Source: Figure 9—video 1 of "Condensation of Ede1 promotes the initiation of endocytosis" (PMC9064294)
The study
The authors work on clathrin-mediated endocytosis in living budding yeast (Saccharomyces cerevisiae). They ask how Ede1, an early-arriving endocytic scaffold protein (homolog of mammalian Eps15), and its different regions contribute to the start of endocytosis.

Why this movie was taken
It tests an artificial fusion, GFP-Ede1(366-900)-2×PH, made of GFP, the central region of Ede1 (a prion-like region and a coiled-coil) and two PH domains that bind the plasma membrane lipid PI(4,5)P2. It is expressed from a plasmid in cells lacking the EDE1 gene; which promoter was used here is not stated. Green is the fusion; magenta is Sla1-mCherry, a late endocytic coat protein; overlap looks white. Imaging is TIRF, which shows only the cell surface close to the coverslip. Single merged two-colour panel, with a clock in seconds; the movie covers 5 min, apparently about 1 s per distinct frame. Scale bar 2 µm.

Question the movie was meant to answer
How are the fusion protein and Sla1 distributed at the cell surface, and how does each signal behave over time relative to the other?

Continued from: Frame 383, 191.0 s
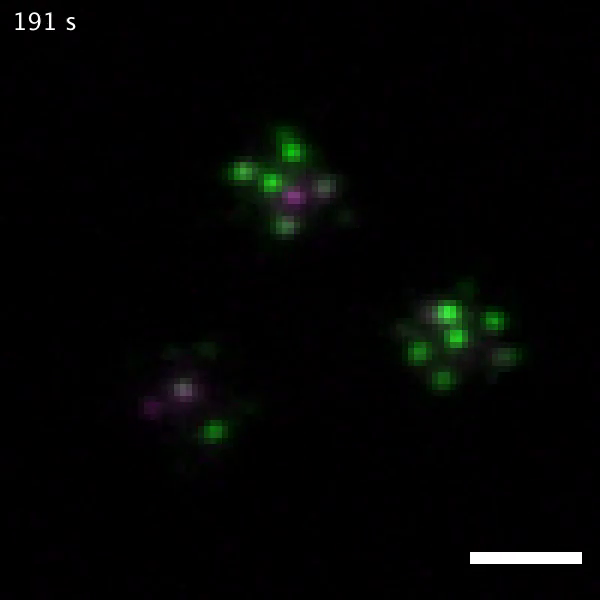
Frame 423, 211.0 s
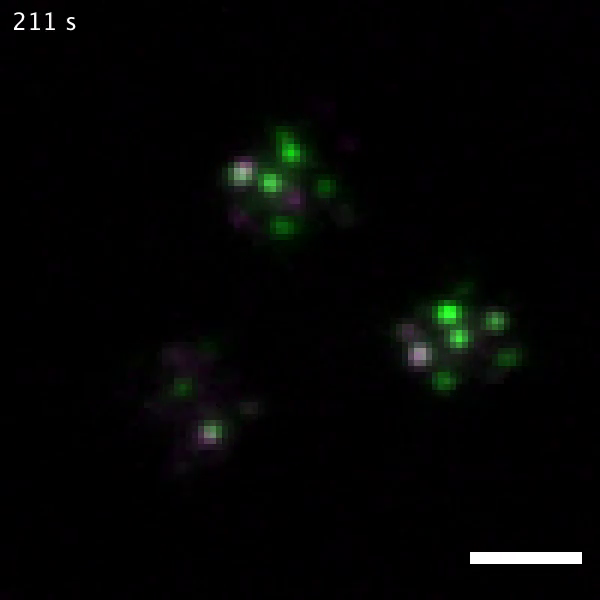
Late coats with and without visible scaffold are running similar courses side by side. In the first cell, the right cluster loses its Sla1 by about 204 s and the lower one, strongest near 198 s, by 208 s, both keeping fusion. The Sla1 patch between them strengthens until about 204 s, then falls quickly after 208 s and is about half gone by 211 s, still without distinct fusion. This supports Sla1 assembly not needing local scaffold, while the tethered fusion seems not to be removed with the coat.

New coats form on persistent clusters: the first cell's left cluster, its central one from about 205 s, the third cell's left cluster from about 198–201 s, and the Sla1-rich cell's lower cluster from about 201–204 s, some 30 s after its last coat. That cell's central site sheds Sla1 by 198 s, leaving weak fusion, and its fusion-free side patch is gone by 208 s. The patch flanking the third cell's brightest cluster clears by about 194–198 s, leaving no distinct fusion.

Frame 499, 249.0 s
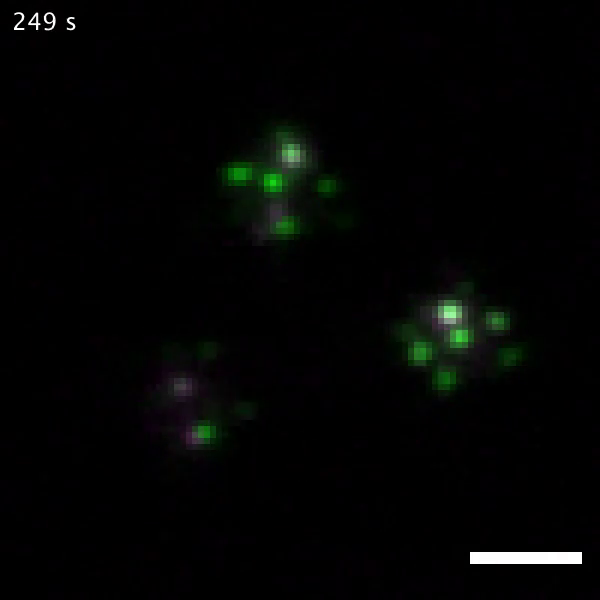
Neighbouring scaffold clusters in the third cell mature on overlapping schedules, so one coat need not leave before the next starts. The inner cluster gains Sla1 from about 218 s, peaks at 224–230 s and is largely bare by 242 s. The brightest cluster begins around 224 s, before that coat leaves, peaks at 236–242 s in its fourth coat and is shedding Sla1 by 249 s. Its previous coat ended by 182 s, so this gap is longer than the earlier ones; recharging probably depends on local adaptors and cargo rather than a fixed clock. Fusion stays at both.

At the first cell's tip, Sla1 rises over the weak outer scaffold at 230–236 s, then over the main cluster from about 240 s, supporting the two-site reading. The lower cluster takes a brief coat at 236–246 s, with Sla1 beside it by 249 s. The patch between the right and lower clusters is gone by 216 s without leaving distinct fusion, and the central cluster sheds its coat by about 222 s.

The left clusters of the first and third cells and the Sla1-rich cell's lower cluster release their coats by 224 s, keeping fusion. That lower cluster later shows Sla1 at one margin, while the cell's central site regains Sla1 by 242 s.

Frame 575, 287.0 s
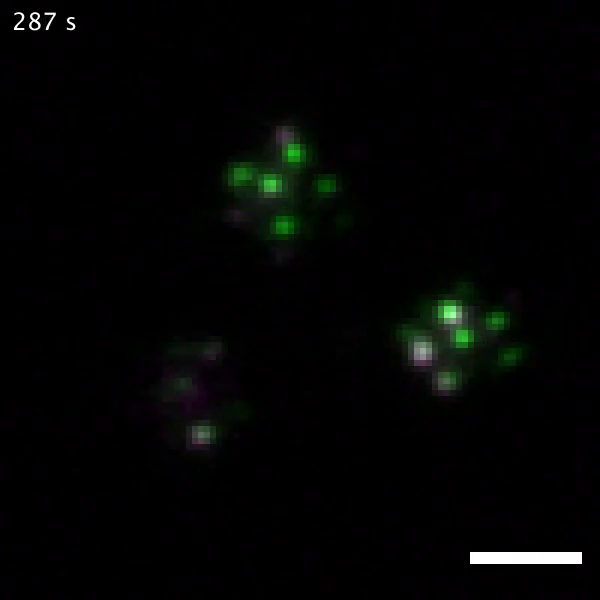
Five minutes in, the tethered scaffold still supports new late coats on the same clusters, with no sign of being used up. In the third cell, the brightest cluster is bare of Sla1 by 256 s, regains it around 280 s and is strongly co-labelled by 287 s. A peripheral cluster opposite the left one carries a coat from about 256 s until it is lost between 280 and 287 s, slightly longer than most here, while the left and lower clusters acquire theirs. Fusion persists at all of them.

In the first cell, the left cluster builds Sla1 from about 262 s, then loses most of it between 280 and 287 s, an abrupt end that fits internalization and uncoating. The main tip cluster is largely bare by 262 s; Sla1 then gathers on the weak outer scaffold from 268 s, further supporting two sites. Two Sla1 patches flanking the lower cluster disappear by 280 s without distinct fusion, so some coats still form outside detectable scaffold.

The Sla1-rich cell's central site again sheds Sla1, leaving weak fusion, as its lower cluster recoats.

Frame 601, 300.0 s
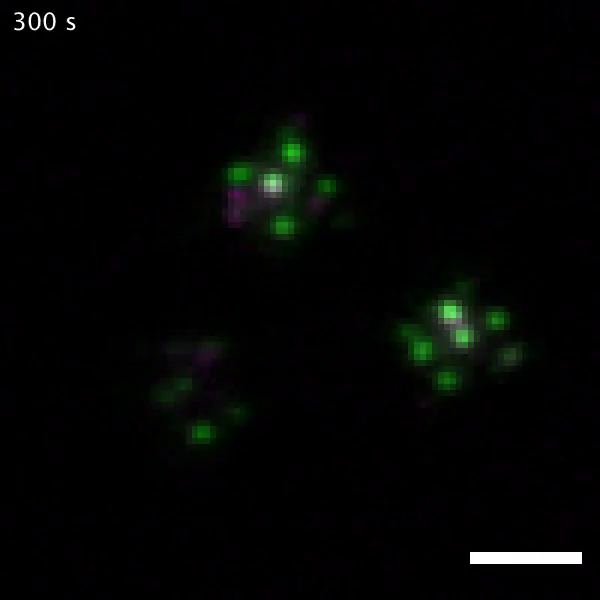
Late coat finishes cycling on three clusters while the tethered scaffold stays behind to the end. In the third cell, the lower cluster loses Sla1 by about 292 s and the left one by 296 s. The Sla1-rich cell's lower cluster sheds most of its coat between 292 and 296 s. Fusion remains at all three, as does weak fusion beyond the first cell's tip after Sla1 leaves by about 294 s.

New coats follow: Sla1 strengthens on the first cell's central cluster from about 288 s and appears on the third cell's inner and lower-right clusters by 298–300 s, as its brightest neighbour declines. Beside the first cell's left cluster, Sla1 grows to about 298 s with no detectable fusion.

Over five minutes, clustering plus PI(4,5)P2 binding thus gives durable platforms that late coat repeatedly joins. They are least durable in the Sla1-rich cell, where fusion signal has slowly fallen by nearly half against 10–15% in the others, gradually rather than with each coat. What seems missing is scaffold departure with the coat, probably because the PH tether holds it or regulatory regions are absent; this movie cannot distinguish these.

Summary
In normal yeast, early scaffold gathers adaptors and clathrin, Sla1-containing late coat follows, and Ede1 leaves around internalization. Here these steps are uncoupled. Ede1's self-associating central region, tethered to PI(4,5)P2, forms discrete clusters that mostly stay for all 300 s, while Sla1 comes and goes on them. Sla1 leaves shared sites by 12 s with fusion remaining. Clusters without Sla1 at 0 s acquire it later: the first cell's central cluster from 28 s, the third cell's inner cluster by 46 s and its brightest from about 62–66 s. At half height, the brightest cluster carries five coats, at about 66–88, 114–132, 162–176, 228–247 and 280–299 s; the third cell's left cluster carries seven. Coats on clusters mostly last 12–25 s at half height, near the 25–28 s full Sla1 lifetime of normal cells [PMC11451990], while gaps vary, probably with local adaptor and cargo supply. Other Sla1 patches cycle without detectable fusion, so cells also build coats without visible artificial scaffold. Sla1 loss here probably reflects internalization and uncoating: in the companion equatorial movie of the same fusion, several Sla1 patches shift about 0.15–0.2 µm into the cell before vanishing while the fusion stays at the surface.

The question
The movie answers the question clearly for distribution and relative timing. The fusion is clustered; about a third of clusters carry clear Sla1 at any moment. About three quarters of Sla1 patches lie within 0.2 µm of a fusion peak, against about a quarter for random positions in the fusion-covered area, and the rest lack detectable fusion (0, 46, 109 and 300 s). Fusion clusters persist for minutes; Sla1 patches last tens of seconds, and their loss does not remove the cluster. The third cell's brightest cluster lacks clear Sla1 at 46 s, is strongly co-labelled at 75 s, bare by 100 s, co-labelled again at 118 and 166 s and largely bare by 182 s. Reuse of single clusters is well supported there, but less so at the first cell's tip, where two neighbouring scaffolds take coats at partly different times. The movie alone cannot show productive internalization or why the scaffold stays. A fragment with only the coiled coil joins patches with timing much like Sla1's [PMC4299599], so the PH tether, or the prion-like region also present here, probably adds the persistence.

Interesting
Coat duration varies less than waiting time: the brightest cluster waits over a minute for its first clear Sla1, then carries coats of 14–22 s separated by about 26, 30, 52 and 33 s; gaps at the left cluster range from about 7 to 57 s. Scaffold may influence initiation while later machinery sets coat lifetime. Confidence is moderate, with few sites; automated tracking with adaptor, cargo and Abp1 markers would test it.

Some coats form beside clusters, as between the first cell's right and lower clusters at 180–212 s and beside its left cluster at 300 s. Dense scaffold may concentrate adaptors at its border, or separate sites may lie nearby. Faint fusion signal under strong Sla1 may be channel bleed-through, since it follows Sla1 at about a quarter of its strength. Confidence is low to moderate; super-resolution imaging with bleed-through and registration controls, comparing coat positions with chance, would help.

The Sla1-rich cell has crowded bright patches at 0 s but few, weak ones by 300 s, and its fusion signal falls by nearly half, against 10–15% in the other cells. Bleaching alone cannot explain such a difference; its growth site may be losing polarity or its surface leaving the TIRF zone. Confidence in the decline is high, in its cause low. A polarity marker and wide-field imaging would separate these.

